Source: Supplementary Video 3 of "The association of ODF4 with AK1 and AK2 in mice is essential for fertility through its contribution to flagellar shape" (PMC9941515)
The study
The authors delete the Odf4 gene in mice and compare the shape, movement and energy metabolism of the sperm flagellum with those of Odf4+/+ mice. ODF4 is a protein of the outer dense fibres, which run along the flagellum.

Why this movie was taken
It is the control (label Odf4+/+, "Movie 3") for an analysis of flagellar beating; Video 4 is the Odf4−/− counterpart. A single spermatozoon is seen in one greyscale transmitted-light panel, with no fluorescent marker. The flagellum has a midpiece (from the neck to the annulus, about 22 µm) followed by the principal piece; the head is about 7 µm long. For the analysis, the head was kept at the same position, and beating was measured halfway along the midpiece and at two points on the principal piece. Sperm were studied before and after capacitation in TYH medium; which state is shown here is not stated. No clock or scale bar is visible, and the frame interval and playback speed of this file are not given.

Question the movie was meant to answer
How do the different parts of the flagellum move in an Odf4+/+ spermatozoon?

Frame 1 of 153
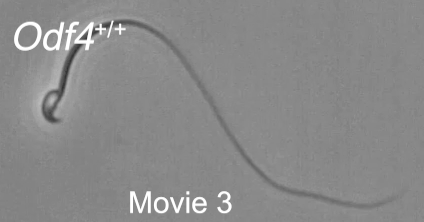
This mouse spermatozoon drives its tail with a 9+2 axoneme, in which dynein motors use ATP to slide neighbouring microtubule doublets; because the doublets are anchored at the neck, sliding becomes bending. Alternating dynein activity on opposite sides normally sends bends toward the tip. Outer dense fibres flank the doublets, adding stiffness and probably carrying force. In the midpiece they lie beneath a mitochondrial sheath; in the principal piece they thin out inside a fibrous sheath that carries glycolytic enzymes. ODF4 is present in this control, so its beat sets the reference for how the stiff midpiece and the thinner principal piece move when the fibres are intact.

The flagellum is now held in a large, smooth bend toward the side to which the hooked head opens (a pro-hook bend), followed by a shallower reverse curve near the tip. Judged against the 7 µm head, the thick, dark midpiece extends to about the crest of the first bend, and it curves continuously into the tapering principal piece with no kink at the expected annulus. Opposite curvatures along one tail fit a travelling wave, but one frame cannot show propagation, nor whether the cell is capacitated.

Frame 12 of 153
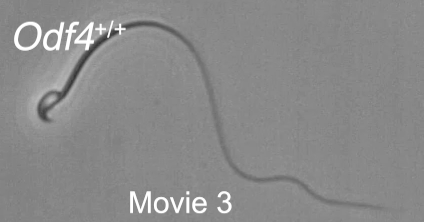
The spermatozoon passes its large pro-hook bend toward the tip, giving the first direct evidence here of a travelling wave. The midpiece straightens behind its neck end, while curvature builds past the expected annulus in the proximal principal piece. Dynein-driven sliding is probably shifting along the axoneme, and the tail bends more tightly where, as known from structural work, the outer dense fibres taper. The slight opposite curve now at the neck may be the start of the next anti-hook bend, although the head also turns, so some of the midpiece's swing is rotation of the whole cell.

Farther out, the principal piece starts a bend of its own. Within the broad, shallow anti-hook curve of its distal half, a tight anti-hook bend appears rather abruptly (frame 6) about 60 µm from the neck, headward of the old curve's centre. A small pro-hook bend forms just beyond it, cutting off a remnant of the old curve near the tip. Both then travel about 5 µm tipward. No anti-hook bend had come from the neck, so local dynein-driven sliding probably starts this one, though the thin, less stiff tail might also buckle between the oncoming bend and the drag on its end.

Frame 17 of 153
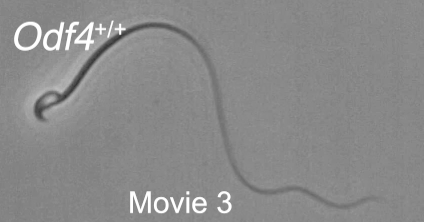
The flagellum keeps sending bends toward the tip while starting the opposite bend at the neck. The midpiece takes on slightly more anti-hook curvature just behind the head as the large pro-hook bend eases a little farther into the principal piece. This strengthens the earlier suggestion of a new anti-hook bend, probably from dynein activity switching between opposing doublet sets. Head and proximal midpiece also turn together, so part of this motion is recoil of the whole cell.

The anti-hook bend born in mid-tail travels nearly a head length and keeps deepening, so it has joined the wave. The small pro-hook bend beyond it moves on by about half as much and becomes slightly gentler. The clearest change is at the tip, which swings from trailing almost straight to curving the anti-hook way. The thin distal tail thus reshapes readily while the midpiece bends gradually, as expected from its lower stiffness; whether local dynein or passive whipping by drag moves the very end cannot be told here.

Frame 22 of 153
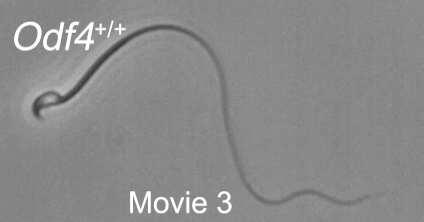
The spermatozoon builds its new anti-hook bend just behind the neck. This curvature strengthens within roughly the first 8 µm of the midpiece, and the mid-midpiece behind it straightens as the large pro-hook bend keeps passing into the principal piece. A true bend is more likely than recoil: the head and adjoining midpiece turn together by about 6°, while the distal midpiece turns the opposite way. Dynein-driven sliding has probably reversed near the neck, and the bend is concentrated there rather than spread along the stiff, fibre-rich midpiece.

Farther out, the distal anti-hook bend becomes rounder and deeper while advancing about half a head length. The small pro-hook bend beyond it travels slightly farther and stands out more clearly again, so its earlier easing was temporary. The anti-hook bend nearest the tip shallows and the end straightens, as if that wave is running out of tail, although the faint tip may also be leaving focus. Bends of different age thus coexist along one flagellum.

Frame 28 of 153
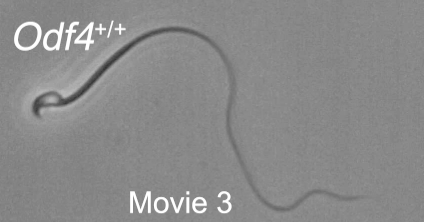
The spermatozoon bends afresh in mid-tail for the second time, where no bend has arrived from the neck. About halfway along the flagellum, the almost straight stretch of principal piece beyond the large pro-hook bend develops a local anti-hook curve, while the leading edge of the pro-hook bend tightens beside it. The paired gain of opposite curvatures could reflect local dynein-driven sliding, but the thinner tail might also buckle between the advancing bend and the drag-loaded distal loop; an out-of-plane twist could exaggerate it. Propagation from the neck therefore cannot by itself explain every bend here.

The midpiece behaves more smoothly: its anti-hook curvature deepens near the neck and the region behind straightens as the pro-hook crest moves on. The distal anti-hook bend advances by just over half a head length, the small pro-hook bend beyond it sharpens, and the anti-hook bend nearest the tip flattens further, supporting the idea that it is dying out.

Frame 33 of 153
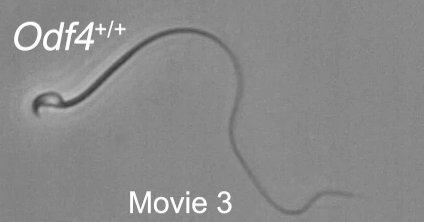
The spermatozoon keeps the new mid-tail bend and carries it toward the tip. Its anti-hook curve deepens and shifts by about half a head length, while the adjoining leading edge of the large pro-hook bend curls back more strongly. This makes a fleeting twist less likely and suggests the bend has joined the travelling wave, probably sustained by local dynein-driven sliding; compression between the advancing bend and the distal tail could still contribute. The principal piece now holds two successive anti-hook bends separated by a nearly straight stretch, so bends do not strictly alternate here.

The midpiece changes less: its anti-hook arc near the neck deepens slightly, with a straight region behind the passing pro-hook bend. The head turns by about 8°, twice as far as the proximal midpiece, while the mid-midpiece holds its direction, so this is bending at the neck rather than recoil. Distally, the older anti-hook and small pro-hook bends advance modestly. The anti-hook curve nearest the tip has all but disappeared, as expected if that wave has run off the end, though the tip is faint.

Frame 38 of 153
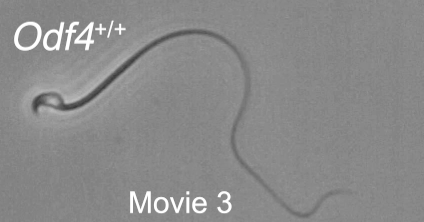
The spermatozoon now moves its whole bend pattern toward the tip nearly in step. The large pro-hook bend, the mid-tail anti-hook bend and the distal anti-hook bend each shift by a similar distance, about half a head length, and the spacing between the two anti-hook bends hardly changes. The mid-tail bend also keeps deepening as it travels, turning the almost straight principal piece beyond it. Active, dynein-driven growth of a propagating bend fits this better than buckling against a stalled distal loop, although buckling could still have started it.

Near the tip, the distal anti-hook bend tightens and the small pro-hook bend moves outward, leaving only a short, faint end beyond it; this wave is probably also running out of tail.

The head turns again, more than the midpiece, so the anti-hook bend at the neck is still building. The stiff midpiece otherwise stays smooth and nearly straight behind it.

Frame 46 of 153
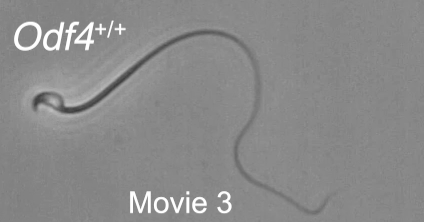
The spermatozoon carries its bends down the tail at a steady pace while the oldest wave runs off the end. The large pro-hook crest advances about half a head length, and the mid-tail and distal anti-hook bends slightly farther. The small pro-hook bend loses about half its visible turn as the stretch beyond the distal anti-hook bend shortens by about as much as that bend advances, so loss at the tip explains it better than defocus.

The mid-tail bend broadens and deepens as it travels, further support for active dynein-driven growth. Between it and the distal anti-hook bend, the formerly straight principal piece gains a gentle pro-hook curve. Alternation is thus weakly returning, through local sliding or passive bending between two strongly curved regions.

The anti-hook arc near the neck deepens only slightly. The head turns farthest, the proximal midpiece less and the distal midpiece hardly at all, so this swing is slow bending behind the neck more than whole-cell recoil, and the rest of the stiff midpiece remains straight.

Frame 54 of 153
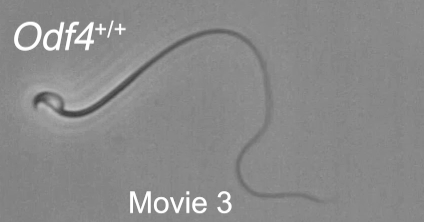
The spermatozoon finishes one wave at its tip as the next takes over the distal tail. The older, distal anti-hook bend shrinks progressively until little or none of it remains, and the end, which had turned up beyond it, now follows the gentle pro-hook curve that had formed behind it. The restored alternation has thus reached the tip, and continuous shrinkage toward the end favours run-off over a local reversal of sliding there.

The mid-tail anti-hook bend advances about a head length and deepens markedly, swinging the whole distal tail around. The large pro-hook crest moves less than half a head length, so this bend lengthens; its leading edge curls more tightly while a straighter stretch opens within it. Dynein-driven sliding is probably still strengthening in the thinner principal piece, although drag also shapes the tip's swing.

At the neck, the anti-hook arc deepens slightly, and the head turns by about 9° while the distal midpiece keeps its direction. The stiff midpiece therefore changes gradually, by bending behind the head, without a new reversal.

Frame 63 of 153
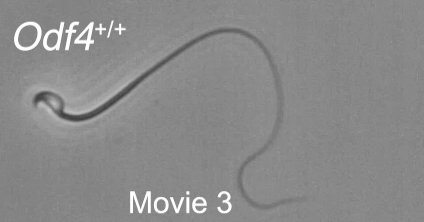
The spermatozoon now confines its large pro-hook bend to the principal piece, while the midpiece carries only the following anti-hook arc and a straight distal stretch. The thick, dark midpiece ends well behind the pro-hook crest, and the straight stretch crosses the expected annulus. The anti-hook arc neither deepens nor moves clearly: it stays concentrated in the third of the midpiece next to the neck, with only a trace more curvature farther along. Sliding probably still favours this bend, which behaves as a held bend while the waves beyond it travel.

In the principal piece, the distal anti-hook bend again outruns the pro-hook crest, about a head length against less than half. The pro-hook bend lengthens, and its straighter middle and tight leading edge merge into a more even, wider arc. The distal anti-hook bend also turns more fully, swinging the tip back toward the head. Dynein activity probably still drives this bend, with drag shaping the loose end. The gentle terminal pro-hook curve shortens with the stretch holding it, as expected from run-off, though the tip is faint.

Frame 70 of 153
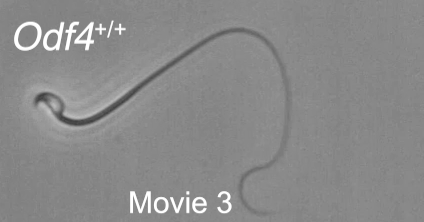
The spermatozoon is running its distal anti-hook bend off the tip, while the large pro-hook bend behind it sharpens at its leading edge. The distal bend again travels farther than the pro-hook crest, somewhat under a head length against about a quarter. The principal piece between them lengthens and straightens, then turns more abruptly into a nearly semicircular distal hook. The more even pro-hook arc seen last time was therefore temporary. Strong opposing curvatures side by side fit locally opposed dynein-driven sliding in the thin distal tail, although drag on the hook could add to them.

The gentle terminal pro-hook curve disappears, probably by run-off, but the fading end may also have left focus.

The midpiece tightens its anti-hook arc a little at the neck. The head turns by about 8° and the midpiece by only 1–3°, so bending there is still growing; no pro-hook bend has yet formed.

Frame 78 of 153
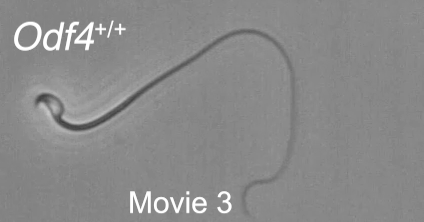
The spermatozoon is starting to reshape its proximal principal piece while the older waves leave distally. Near the expected annulus, the straight stretch becomes faintly sinuous: a slight pro-hook curve forms where the tail thins, followed by a shallow anti-hook curve just behind the large pro-hook crest. This is probably local dynein-driven sliding where the mitochondrial sheath ends, but passive buckling of the less stiff principal piece could look similar.

The midpiece itself stays smooth. Its anti-hook arc deepens further and the head turns with respect to it; bending there still grows.

Farther out, the pro-hook crest advances about a third of a head length and the distal anti-hook bend about two-thirds. The limb between them straightens further, keeping tight curvature at its leading edge. The terminal hook loses much of its visible arc, consistent with continuing run-off, although its end fades near the field's edge.

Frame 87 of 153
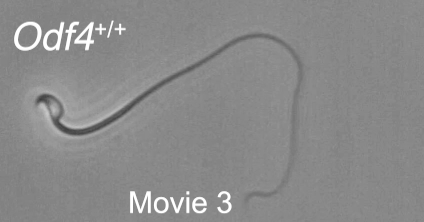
The spermatozoon again starts an anti-hook bend in mid-tail, repeating what it did earlier and making a chance buckle less likely. The principal-piece limb beyond the large pro-hook crest first stays straight, then dips the anti-hook way just past the crest's shoulder as that shoulder tightens. The long pro-hook region is thus divided in two, with its leading part continuing toward the tip. Local dynein-driven sliding probably starts the new bend. Because the distal hook is now small, compression against a large distal loop seems a weaker cause, though drag may still contribute.

Near the expected annulus, the faint pro-hook and anti-hook curves persist, grow slightly and shift outward, which favours real, travelling bends over a passing ripple. The midpiece still carries one smooth anti-hook arc, which tightens near the neck as the head turns by about 9°, with no reversal.

The terminal anti-hook bend shortens as the pro-hook curve behind it advances nearly a head length. Its end now fades well inside the field, so run-off remains likely, with some defocus possible.

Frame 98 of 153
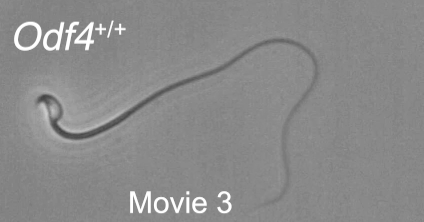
The spermatozoon turns its new mid-tail anti-hook curve into a full bend that travels and grows. It deepens steadily and moves more than a head length along the principal piece, against somewhat less for the large pro-hook crest, whose leading edge curls back toward the head to meet it. Because this growth occurs without a large distal loop to compress the tail, active dynein-driven sliding becomes the better explanation, with drag still contributing. Unlike the earlier cycle, a pro-hook bend lies beyond the new bend, so curvatures alternate here.

In the proximal principal piece, the shallow pro-hook and anti-hook curves become distinct. The anti-hook one advances at about the crest's pace and the pro-hook one more slowly, strengthening the case that they are real travelling bends.

The terminal anti-hook bend disappears as the end shortens and fades, most likely by run-off.

The midpiece keeps its smooth anti-hook arc; it and the head rotate slightly together, suggesting recoil, with no reversal at the neck.

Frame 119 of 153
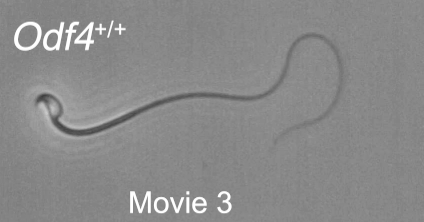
The spermatozoon enlarges the shallow anti-hook bend of its proximal principal piece into one of its main bends. Its turn grows from about 15° to 80° as it travels about a head length, its front edge following directly behind the large pro-hook bend, while the gentle pro-hook curve behind it broadens just beyond the expected annulus. The faint curve was thus the start of a full wave, probably strengthened by local dynein-driven sliding.

Farther out, the pro-hook bend closes into a tall hook, swinging the tail end back toward the head. The distal anti-hook bend travels some 15 µm, farther than the hook behind it, and keeps deepening until about frame 113 before losing its arc at the tip. The terminal pro-hook curve disappears first, fitting run-off.

The midpiece reaches its strongest anti-hook bend at about frames 103–111, still concentrated near the neck, and then begins to open: roughly a third of its turn is gone by now, and the head starts to turn back. The bend relaxes in place, with no reversal yet. The principal piece is thus producing successive bends during one long midpiece bend.

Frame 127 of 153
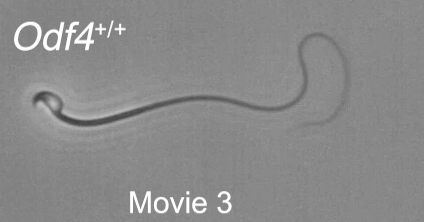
The spermatozoon is now clearly relaxing its long midpiece bend. The anti-hook arc opens steadily because the head and distal midpiece rotate in opposite senses, the head by about 18° and the midpiece by about 8°, so this is true unbending rather than recoil. Dynein-driven sliding near the neck is probably weakening or switching sides, with elastic recoil of the outer dense fibres perhaps helping. The arc keeps its anti-hook sense, so no reversal has occurred.

In the principal piece, the enlarging anti-hook bend advances nearly a head length and deepens until its leading limb leans back toward the head. The large pro-hook bend ahead also advances along the tail, by about 5 µm, and tightens. Its apex hardly shifts across the field because the deepening bend behind it draws that part of the tail back, so the wave itself is not held up. Strengthening local sliding fits two neighbouring bends that tighten while both travel. The gentle pro-hook curve behind keeps its size, so alternation persists.

At the tip, the faint anti-hook bend shortens while the pro-hook curvature behind it tightens, again consistent with run-off.

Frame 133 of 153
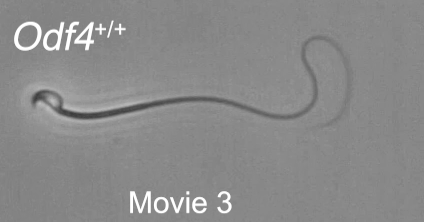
The spermatozoon keeps unbending its midpiece, extending the relaxation seen last time. The anti-hook arc flattens as the distal midpiece swings about 4° the pro-hook way, while the head turns about 11° the opposite way, so recoil of the whole cell cannot explain it. Dynein-driven sliding near the neck is probably still weakening or being opposed, with elastic outer dense fibres helping. The neck remains curved the anti-hook way, so the reversal is incomplete.

The gentle pro-hook curve beyond the midpiece mostly tilts with it and does not clearly deepen. Farther out, the main anti-hook bend advances a little under half a head length and turns more, leaning its leading limb farther toward the head. The tightest part of the large pro-hook bend keeps moving tipward by about 4 µm, although its apex scarcely shifts across the field. The tail loop narrows because both bends tighten as they travel, which fits continued active bending. The terminal anti-hook curve has almost gone, probably by run-off, though the tip is faint.

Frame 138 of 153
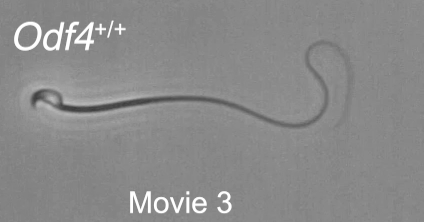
The spermatozoon carries its midpiece further toward reversal. The anti-hook arc becomes shallow as the head turns about 13° and the distal midpiece tilts a few degrees the opposite way, so unbending is still genuine. The neck remains faintly curved the anti-hook way. Pro-hook curvature now reaches headward of the expected annulus into the distal midpiece, while the gentle bend beyond hardly deepens. Sliding that favours the pro-hook side may therefore be gaining there, with elastic relaxation of the outer dense fibres also contributing.

In the principal piece, the main anti-hook bend advances somewhat under half a head length, and its leading limb leans farther headward. The next pro-hook bend moves tipward by a similar distance along the tail, and the loop narrows again because both stay tight while the limb between them swings back. The tip loses its inward pro-hook curl late in the interval and points more nearly straight; passive unbending or run-off could do this, and the faint end may partly have left focus.

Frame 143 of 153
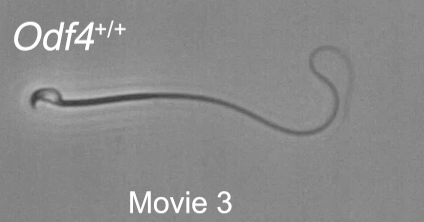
The spermatozoon has now almost erased the long anti-hook bend of its midpiece, bringing it to the threshold of reversal. The arc behind the neck straightens while the head turns about 12° and the midpiece as a whole barely rotates, so the shape change is again real unbending. No pro-hook bend has formed at the neck itself. The middle of the midpiece passes through straight to the faintest pro-hook curve, joining the curvature already present in the distal midpiece; the bend beyond the annulus keeps its strength. Sliding that favours the pro-hook side is probably gaining within the midpiece, helped by elastic straightening of the outer dense fibres.

In the principal piece, the main anti-hook bend advances about half a head length and turns farther. The pro-hook bend ahead advances equally along the tail and tightens to a radius of about 3 µm, so the gap closes and the loop becomes smaller, consistent with active bending as the wave travels. The stretch beyond it shortens as the bend nears the tip.

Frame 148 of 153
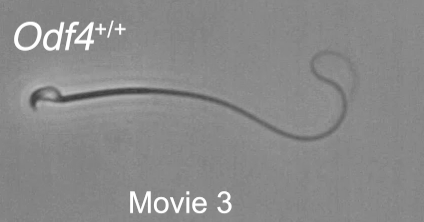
The spermatozoon has now reversed most of its midpiece, ending the long anti-hook bend. Only a trace of that arc is left at the neck, and the middle and distal midpiece curve smoothly the pro-hook way, joining the bend around the expected annulus. The head turns about 12°, far more than the proximal midpiece, and the distal midpiece tilts the opposite way, so the change is true bending rather than recoil. Dynein-driven sliding has probably switched to the pro-hook side, and the stiff, fibre-rich midpiece spreads the new bend into a shallow arc. Pro-hook curvature has reached progressively nearer the neck, although a fading neck bend on top of a general pro-hook gain could look the same.

In the principal piece, the main anti-hook bend advances about half a head length, and its leading limb leans farther headward. The next pro-hook bend also travels about half a head length along the tail and tightens, shrinking the loop even though its apex barely shifts across the field. The stretch beyond it shortens as the bend approaches the faint tip.

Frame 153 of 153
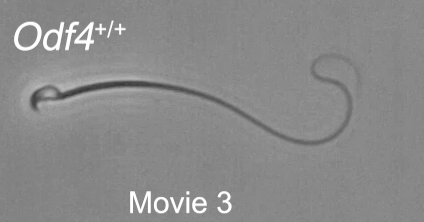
The spermatozoon is building its new pro-hook bend through the midpiece, confirming the reversal. The shallow arc deepens steadily as proximal and distal midpiece rotate in opposite senses; the head turns about 10°, but recoil alone cannot bend the midpiece. Pro-hook curvature now reaches almost to the neck and is spread nearly evenly from there to beyond the expected annulus. Elastic straightening of the outer dense fibres could have helped erase the old bend, but cannot drive curvature past straight; dynein-driven sliding favouring the pro-hook side is the likelier cause.

In the principal piece, the main anti-hook bend advances by up to half a head length and has turned through about 190°, so its leading limb leans farther headward. The next pro-hook bend keeps moving tipward and tightens to a radius of about 2.5 µm, while the end fades.

Across the movie, the midpiece passed from pro-hook to anti-hook and back in one slow, smooth swing, while the principal piece formed and shed several tighter bends. One cell without a clock gives no beat frequency or ODF4 effect.

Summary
A mouse sperm tail beats when dynein, using ATP, slides microtubule doublets that are anchored at the neck, so sliding becomes bending. Outer dense fibres stiffen the tail, most strongly in the midpiece. There is no clock, so times are frame numbers; many frames are repeats, leaving 58 distinct images.

The spermatozoon began with its midpiece in a large pro-hook bend (frame 1), which passed into the principal piece as an anti-hook bend grew just behind the neck (17–63). That bend stayed near the neck, strengthened until about 103–111, then relaxed in place (113–143), and the midpiece reversed into a shallow pro-hook bend (148–153).

Meanwhile the principal piece formed new anti-hook bends at mid-tail (6, 28, 87), and another grew from a faint proximal curve (78–127). These bends generally deepened as they travelled. The older ones disappeared at the tip, by run-off or partly by defocus; the last was still travelling at 153. Local dynein activity probably strengthened them, with drag shaping the loose end. Late on, two neighbouring bends tightened into a small loop while both kept moving tipward (127–153).

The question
Partly answered. The midpiece swings slowly from pro-hook to anti-hook and back to a shallower pro-hook bend (1, 33, 70, 127, 153). Its anti-hook bend is held mainly in the third nearest the neck and does not travel. The principal piece carries bends toward the tip, but also starts and amplifies its own. It forms several bends during one midpiece swing, and the thin distal tail bends most sharply, to a radius of about 2.5 µm at the end. The tail curves continuously through the expected annulus, without a kink. An anti-hook bias in the midpiece and a pro-hook bias in the principal piece were also found in most tethered wild-type mouse sperm studied elsewhere [PMC8159377].

The movie cannot give beat frequency or wave speed, since the frame interval is unknown. It covers less than one full midpiece cycle in one cell of unstated capacitation state. In Video 4, one Odf4−/− spermatozoon keeps its midpiece folded back while its principal piece still bends, but one cell of each genotype cannot establish an ODF4 effect.

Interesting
1. Anti-hook bends arose 55–70 µm from the neck, ahead of the large pro-hook bend (6, 28, 87). The principal piece may start bends itself, perhaps because curvature switches dynein locally, as in a model that reproduces human sperm beats [PMC10063217]. I am confident they formed, less so that dynein started them. Test: track curvature along many tails, and repeat at raised viscosity or in demembranated sperm with graded ATP; buckling should depend on load.

2. During reversal, pro-hook curvature appeared first in the distal midpiece and then nearer the neck, its edge moving from about 19 to 3 µm (133–153). Reversal might spread headward, but a neck bend fading during a general pro-hook gain would look the same. Confidence is low to moderate. Test: mark the annulus with a fluorescent septin and measure local curvature over several beats.

3. The anti-hook bend near the neck grew and decayed in place for most of the movie while waves travelled beyond it (17–146). Neck anchoring, the stiff midpiece or the held head could keep it there. The pattern is clear, its cause is not. Test: compare tethered with free sperm, and sperm with softened outer dense fibres, using the same curvature maps.

